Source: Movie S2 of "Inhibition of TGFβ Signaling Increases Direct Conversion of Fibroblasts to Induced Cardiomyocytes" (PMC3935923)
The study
The authors try to convert mouse fibroblasts directly into induced cardiomyocytes (iCMs) by switching on five transcription factors (Hand2, Nkx2.5, Gata4, Mef2C and Tbx5) with doxycycline, and test what small molecules, including inhibitors of TGFβ signalling, do to the conversion.

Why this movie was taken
It is part of the description of cultures made from mouse embryonic fibroblasts (isolated at E14.5), filmed live at day 18 after induction of the factors. The caption does not say whether these cells also received a small molecule or only vehicle. The frames are greyscale and look like transmitted light; no fluorescent marker is visible, although cells in this study generally carry a Troponin T-GCaMP calcium reporter and a nuclear mCherry label. Single panel, with no labels, clock or scale bar in the frames supplied. The first and last frames show different views, so the field may change during the film. Frame interval, playback speed and magnification are not stated. The paper does not identify the large rounded structures in view.

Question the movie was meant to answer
Do cells in this culture move, and if so, which ones, and how does the timing compare between neighbouring cells?

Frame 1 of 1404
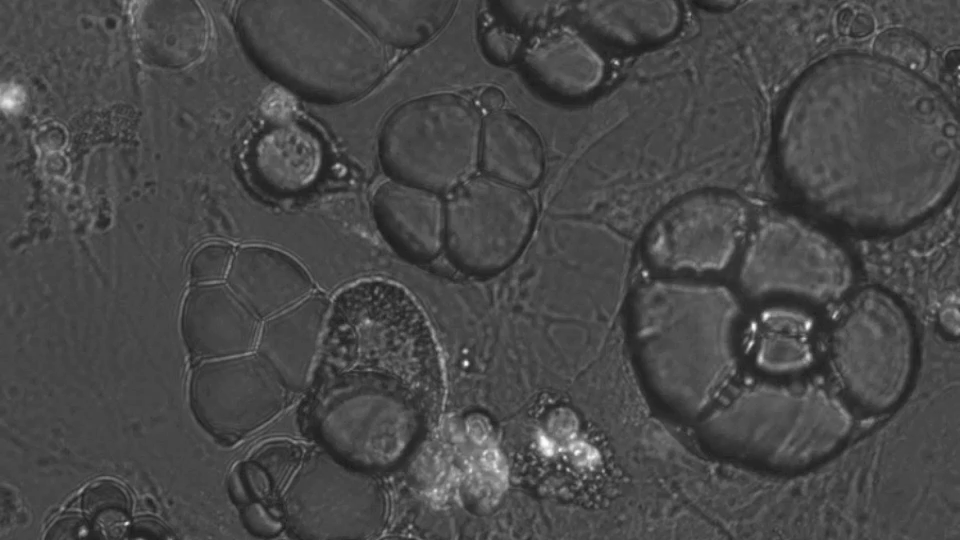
These mouse embryonic fibroblasts have carried five induced cardiac transcription factors for 18 days, and the experiment asks whether some of them now contract. Hand2, Nkx2.5, Gata4, Mef2C and Tbx5 together can switch on sarcomere, ion-channel and calcium-handling genes. In a working cardiomyocyte, an action potential admits calcium, the sarcoplasmic reticulum releases more, and troponin C binding lets myosin pull on actin. Gap junctions pass the excitation on, so coupled neighbours beat nearly together, while uncoupled cells keep their own rhythms.

The culture is mixed and partly degenerate-looking. Thin, spread cells and fibrous strands form a flat layer that probably includes unconverted fibroblasts and matrix. On it sit large, smooth-walled rounded bodies, some pressed together with flat shared walls like soap bubbles, which suggests pressurised, fluid-filled compartments. They could be swollen vacuoles, blebs or cysts; large lipid droplets are less certain, and the paper does not identify them. One swollen cell or sac is packed with granules, which may later jiggle by Brownian motion without any contraction. Rounded, refractile clumps beside it may be dying cells.

Transmitted light shows neither sarcomeres nor calcium, and one still frame cannot reveal beating. The useful evidence will be repeated shortening that drags attached neighbours, and its timing between cells.

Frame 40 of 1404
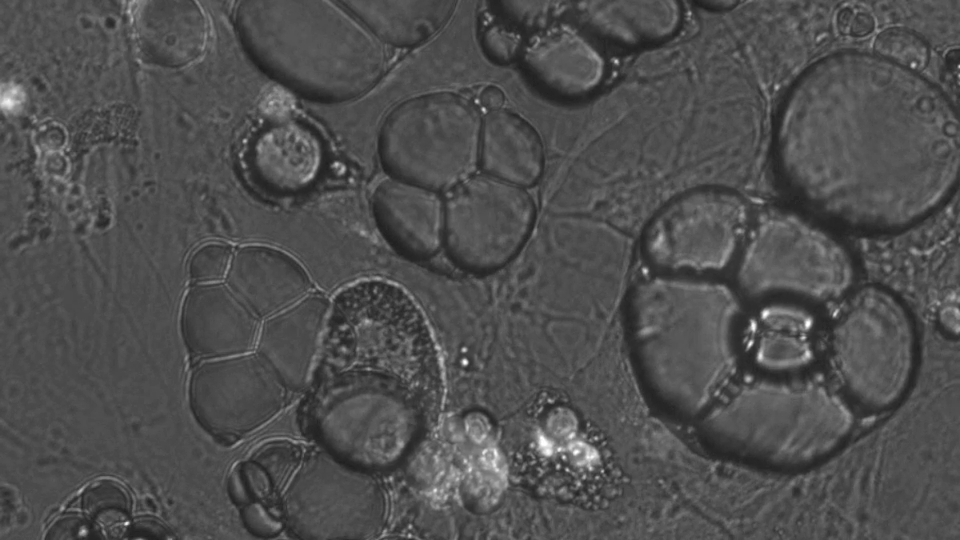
Cells in the spread layer below the large multi-compartment body are probably beating. The film opens with this part of the culture already pulled in; it relaxes within a few frames, is pulled in again abruptly at about frame 19, eases off in steps and is back at rest by about frame 31. In the pull the large body moves by about one hundredth of its own width, the four-compartment cluster by somewhat less, the granule-packed cell by about a third as much, and the debris on the far side hardly at all. A moving dish would carry everything equally, so the graded pull points to a source within the layer.

The fast pull and slower release are what calcium-triggered myosin shortening followed by calcium re-uptake would give; fibroblast traction usually changes more slowly. The compartments keep their outlines and shared walls, so they ride passively on cells that do the work beneath or beside them.

At frame 40 the granule-fringed refractile clump has just slipped sideways, toward the granule-packed cell, while the large body is still at rest. The same slip came just before the pull at frame 19, so a cell near the clump may shorten slightly ahead of its neighbours.

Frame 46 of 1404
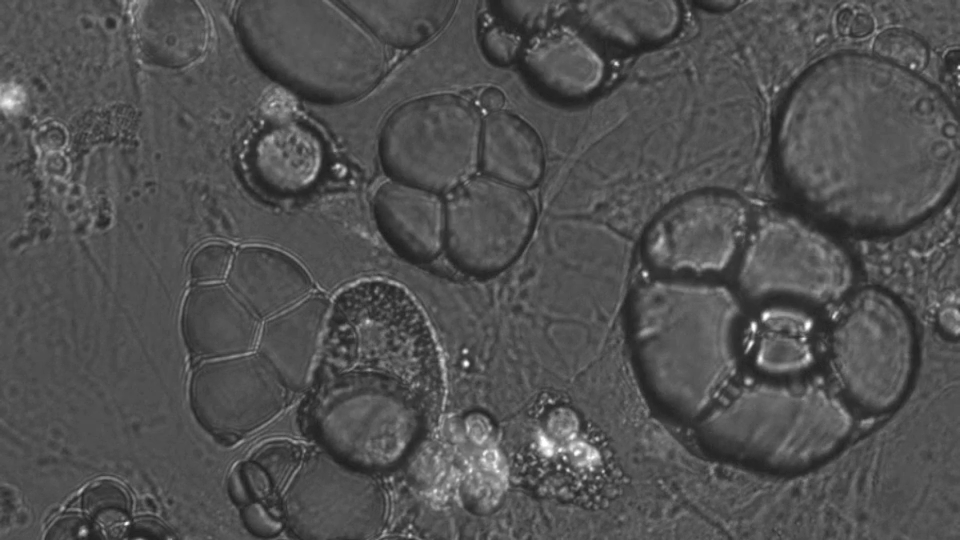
The layer contracts again, about 27 frames after the last pull. The large multi-compartment body, the four-compartment cluster and the strands between them all move at once toward a patch of layer just below the large body, beside the granule-fringed clump. The large body moves by about one hundredth of its width, the four-compartment cluster by about three quarters as far, the nearby large sphere by less than half as far, the granule-packed cell and its thin-walled neighbours by about a quarter, and the far-side debris by about a tenth. Movement that converges on one place and fades with distance is the sign of shortening cells, not of a moving dish.

The clump, which had slipped the other way just before, is drawn back toward the same patch. That fits one cell shortening first and being stretched again when its stronger neighbours follow, although so few images cannot prove it.

The compartments keep their outlines and shared walls, so they act as passive markers of force. Their shared timing fits electrically coupled cells contracting as a group; one large cell pulling on everything attached to it would look similar.

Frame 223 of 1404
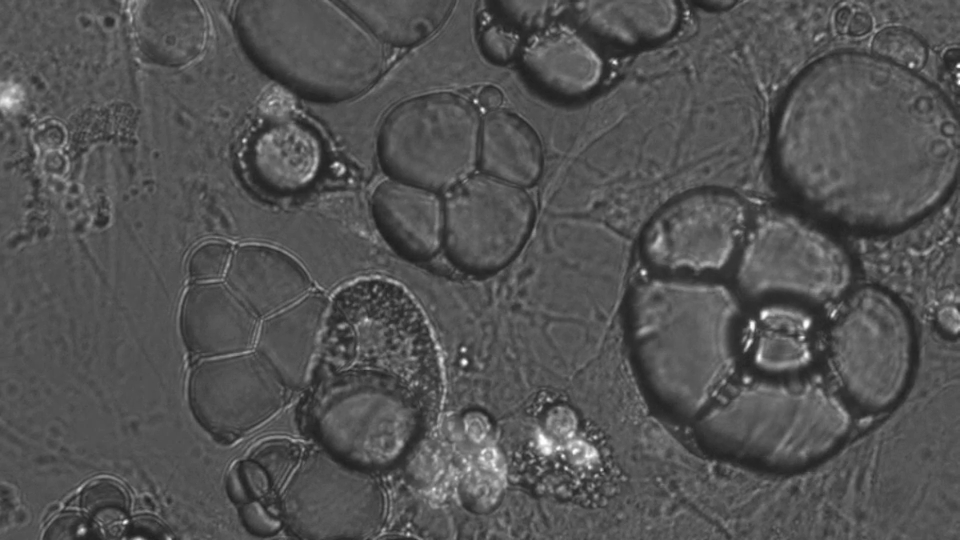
The contractile group beats on through the whole stretch, with new pulls at about frames 70, 97, 124, 142, 163, 181, 202 and 220. Each time the large multi-compartment body, the four-compartment cluster, the large sphere and the strands jump together toward the same patch of layer below the large body, then relax in steps; the debris on the far side stays almost still until a slight shift of the whole field begins near the end. Repeated pull and release, graded with distance, makes beating cells the only convincing explanation.

The pace quickens. Beats come 24 to 27 frames apart at first and 18 to 21 frames apart from about frame 124, perhaps because pacemaking cells depolarise sooner, although without a known frame interval no rate per minute can be given. Beats later in the stretch are also smaller, partly because the layer has not always relaxed fully before the next one.

All the marked structures around this group move within one image of each other, so the cells pulling on them act as one unit. Before the early beats, at about frames 64, 91 and 118, the granule-fringed clump again slips sideways one image ahead. That repeated lead makes a small early-firing cell near it more likely, though which cell starts the beat remains a guess.

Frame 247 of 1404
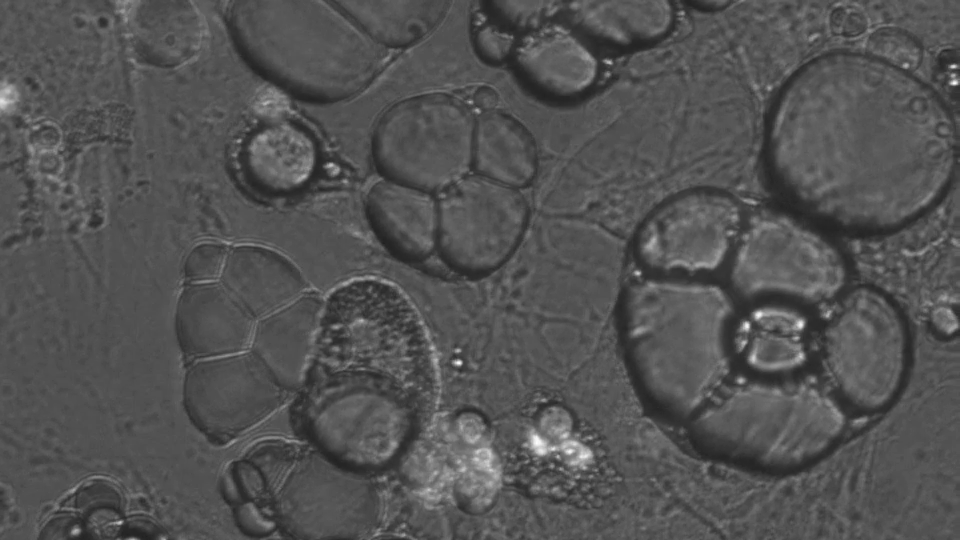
The group completes one beat and starts another before the stage begins to move. The large multi-compartment body and the four-compartment cluster stay pulled in until about frame 232, fall back to rest by frame 235 and are pulled in again at about frame 241, toward the same patch of layer as before. Relative to the granule-packed cell, the large body moves about twice as far as the four-compartment cluster, so this is again a local pull and not the dish.

At the very end a different movement is added. The large body, the four-compartment cluster, the granule-packed cell, its thin-walled neighbours and the far-side debris all slide sideways together by a similar amount, and the fine granules smear along that direction. A contraction would fade with distance from its source; this does not, so the stage has started to move.

The pause of about 21 frames between pulls matches the recent rhythm, so the cells are still firing regularly.

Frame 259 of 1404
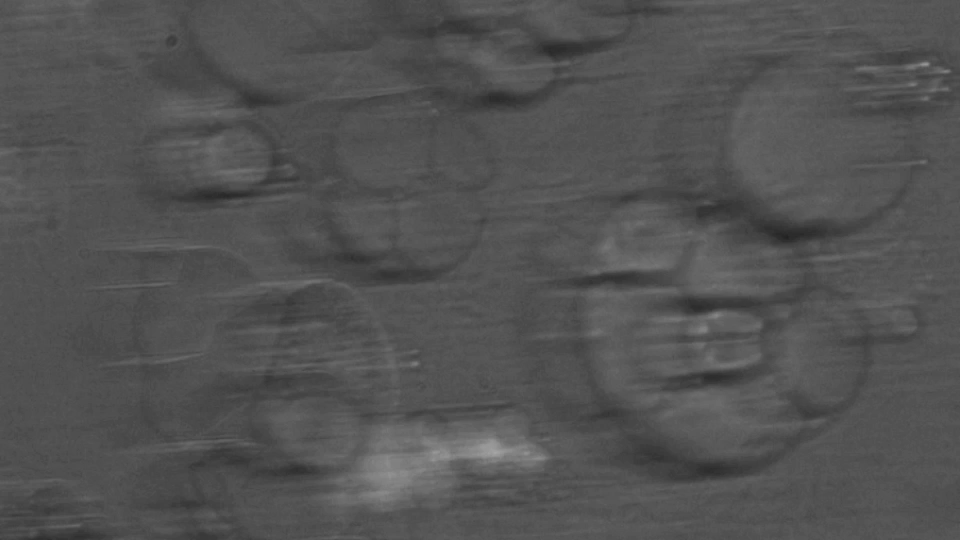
The culture is being carried sideways as a whole, almost certainly by the stage moving, so the beat cannot be followed for the moment. The multi-compartment body, the large sphere, the four-compartment cluster and the granule-packed cell all streak along one axis and end displaced by about the same distance, while a tiny speck, probably in the optics, stays sharp and in place. A contracting cell shortens between its adhesions, so its pull converges on a source and fades with distance, as the earlier beats did. Here the spacing holds.

The compartments travel with the layer and keep their broad arrangement, so they are probably still attached and intact. The streaking is many times larger than a beat and would hide one, so rhythm and coupling between neighbours must wait until the view settles.

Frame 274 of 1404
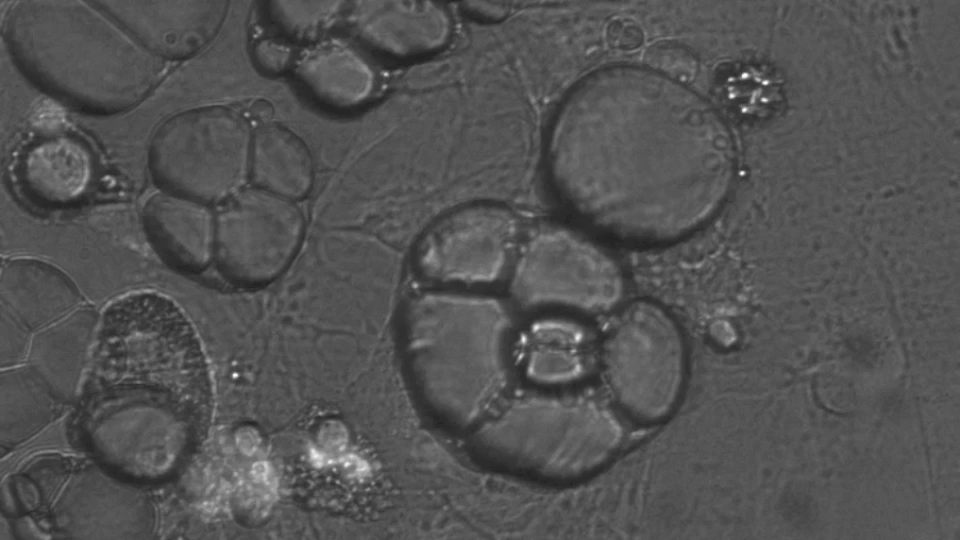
The culture has come through the stage move intact and attached, but streaking hides any beat for most of this interval. The multi-compartment body, the large sphere, the four-compartment cluster and the granule-packed cell have travelled about the same distance in the same direction before coming sharp, unlike the converging pulls of the beats before.

The compartments kept their spacing, outlines and shared walls while being carried along, so they are probably anchored to the layer rather than floating loosely. In the large body, five compartments surround a small refractile core, with walls meeting as in a foam. That would fit membranes under tension around fluid, though whether each compartment is a cell, a vacuole or a cyst remains open.

Fine strands, now clear, run between the four-compartment cluster and the large body. They may be thin cell processes or matrix, and could carry one cell's pull to its neighbours, which would help explain why the two bodies jump together. The settled view will show whether the rhythm has survived the move.

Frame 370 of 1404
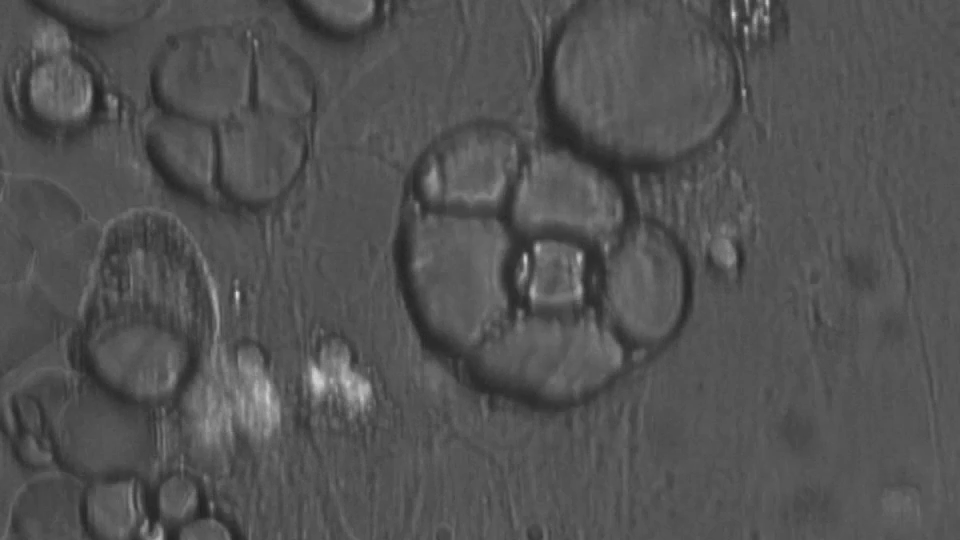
The same group resumes beating as soon as the view settles, so being moved has not stopped it. Pulls begin at about frames 286, 307 and 325, around 20 frames apart as before. In each, the large multi-compartment body moves toward the layer below it and the four-compartment cluster slants in from the other side. The strands between them are carried along, while the bare area on the far side does not share the pull. The movement is about one hundredth of the large body's width, so it is easily missed in single frames.

The large body, four-compartment cluster and strands start together within one image. They sit on or beside the same shortening cells, so this shows one coordinated unit and cannot by itself separate coupled cells from a shared tether.

At the end, the large body, sphere, four-compartment cluster and granule-packed cell streak together and travel equally far, at right angles to the previous move. This is another stage move, bringing more rounded bodies into view beyond the granule-packed cell. The compartments ride along intact, so they still look attached.

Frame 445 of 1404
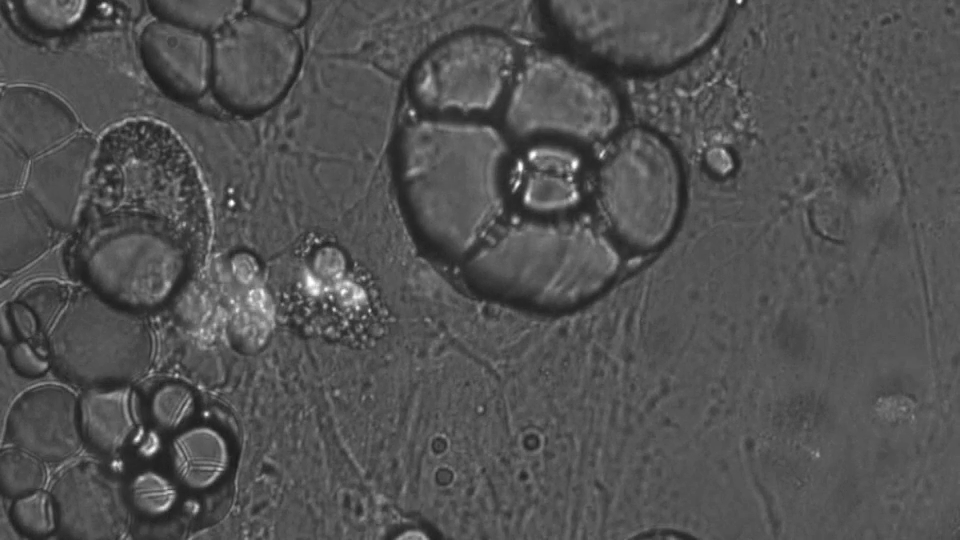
The group keeps beating while the stage carries the culture onward in several steps. Measured against debris on the far side, which is carried along but not pulled, the multi-compartment body jumps toward the layer below it at about frames 376, 415 and 439 and relaxes in between. The small refractile body beside it jumps at the same moments. Some beats could be hidden in the streaked phases, so the unequal gaps do not prove an irregular rhythm.

The sharper view says more about the cells' condition. The large body's refractile core is split by a cross-wall, so the foam-like partitioning continues at a smaller scale. One refractile clump sits in a patch of fine, round granules, which would fit a dying cell breaking into vesicles or a cell loaded with lipid droplets. Newly visible below the granule-packed cell, a thin envelope encloses several refractile spheres, probably vacuoles or droplets held within one cell or cyst.

The flat layer where the pulls converge shows only strands, thin processes and small granules. The contractile cells are therefore probably thin and well spread, hard to outline without a cardiac marker.

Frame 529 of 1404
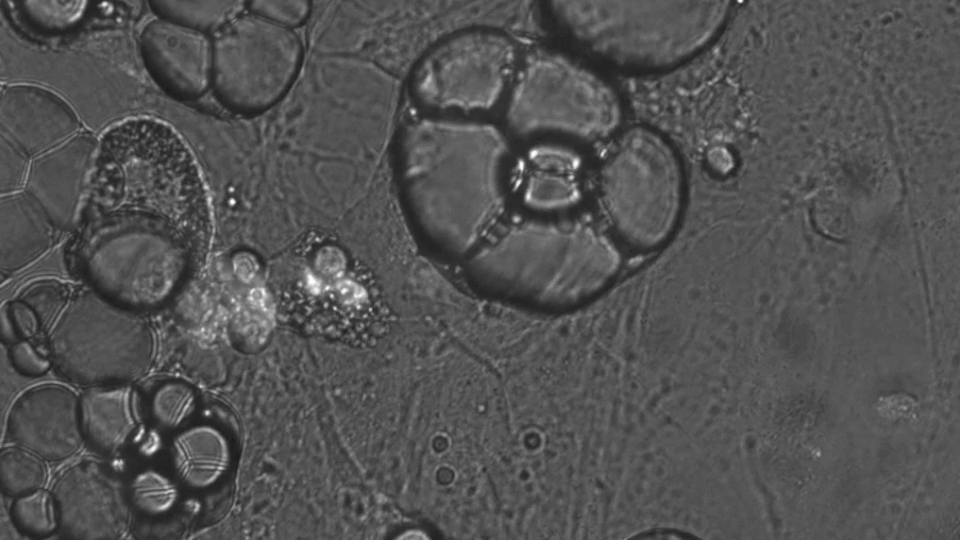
The contractile group beats in a view that stays put, and its centre now lies inside the field. At about frames 460, 484 and 517 the multi-compartment body is pulled one way while the layer on the opposite side, with its strands and small dark droplets, is pulled the other way to meet it. Both sides converge on a thin, spread patch of layer around the forked process, between the large body and the granule-fringed clump. Objects on both sides approaching one place at once cannot be drift; cells in that patch are shortening.

The pull fades outward. The vacuole-filled cluster and the granule-packed cell are tugged only a little and the far-side debris not measurably in step, so the group has an edge. Each pull is abrupt and then released in steps. The gaps of about 24 and 33 frames are longer and less even than before the stage moves.

The rounded compartments and the clump keep their shapes, so they are loads, not motors. The working cells are flat and almost featureless here, as thin converted cells would be in transmitted light, but only a troponin or calcium signal could identify them.

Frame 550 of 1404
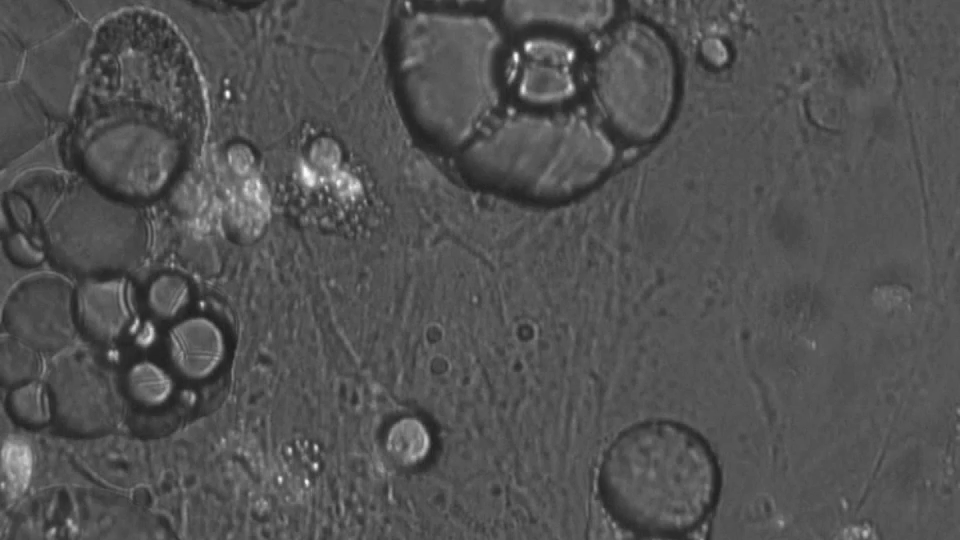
Another stage move carries the culture along the same axis as before, and its streaking hides any beat of the contractile layer. The multi-compartment body's core, the granule-packed cell, the vacuole-filled cluster below it and the far-side debris all travel about equally far and come sharp with their arrangement kept, so the layer stays attached.

The thin envelope still holds its refractile spheres in the same arrangement, so they are probably confined within one cell or cyst rather than loose in the medium.

The new area adds a large, finely granular sphere whose margin seems to continue into a tapering skirt, perhaps a swollen cell still anchored to the layer. A smaller refractile sphere sits at the end of a long strand on the far side of the contractile patch from the large body, and a patch of droplets lies nearby. Swollen or degenerating bodies therefore look widespread. The newly seen cells have been settled too briefly to judge for beating, but the small sphere is well placed to report the pull from the other side.

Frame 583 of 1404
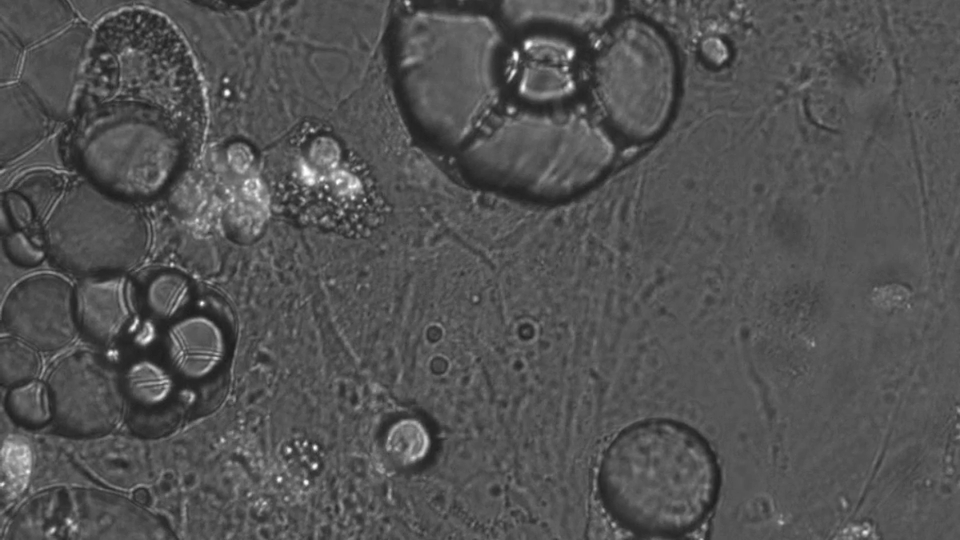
The contractile group goes through a long relaxation and then one clear beat. From about frame 562 to 574 the structures around it lie at rest. At about frame 577 the multi-compartment body and the small refractile sphere, on opposite sides of the spread patch, jump toward each other. Each moves by only about one hundredth of the large body's width, but for the small sphere that is roughly a twentieth of its own diameter. By frame 583 both have begun to slip back. The strand leading to the small sphere is carried with it, so it may help pass the force on.

The large granular sphere scarcely moves and the far-side debris stays put, so they lie outside the reach of this group or on cells that do not contract.

Sharper detail shows that the granules around one refractile clump are separate, round and fairly uniform, crowded at its edge without dispersing. They are therefore probably held in or on one cell, as lipid droplets or as vesicles from a dying cell. The granular sphere's mottled interior shows no clear directed flow.

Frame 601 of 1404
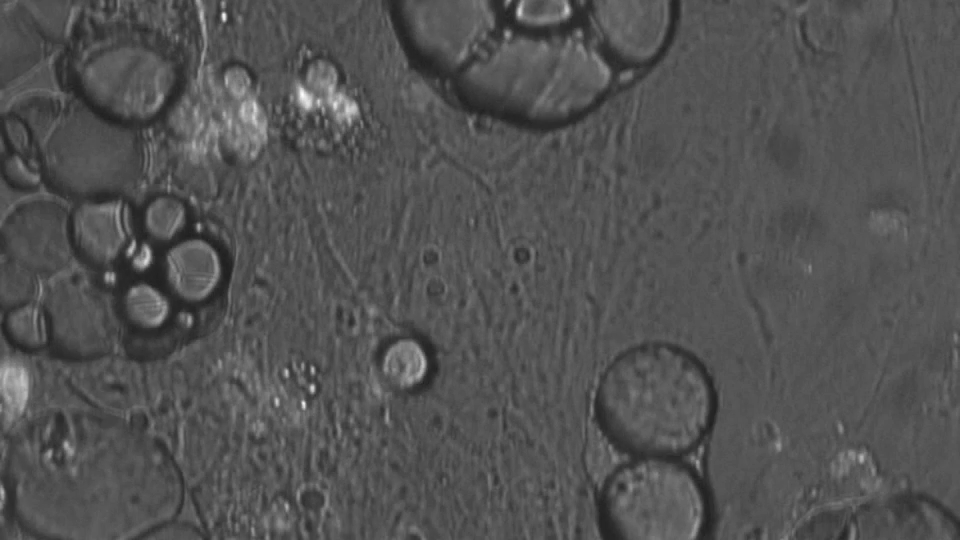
The contractile patch relaxes from its last beat, rides another stage move along the same axis as before, and is pulled in again at the very end. Measured against the large granular sphere, which barely responds to the beat, the small refractile sphere slips back slowly from about frame 583 and then jumps toward the patch at frame 601. Any beat during the streaked phase between would be hidden. The vacuole-filled cluster, the granular sphere and the far-side debris otherwise travel about equally far and keep their spacing.

The move corrects my frame 550 reading: the granular sphere's "skirt" now looks like a thin envelope bridging to a second, similar sphere just below it. The pair could be two swollen cells, or two compartments under one membrane, as in the vacuole-filled cluster. That would make enclosed, fluid-filled bodies a recurring form in this culture, probably from vacuolation or cyst formation rather than sarcomere assembly.

More rounded bodies enter beside the pair, but they have not yet been still long enough to judge for beating.

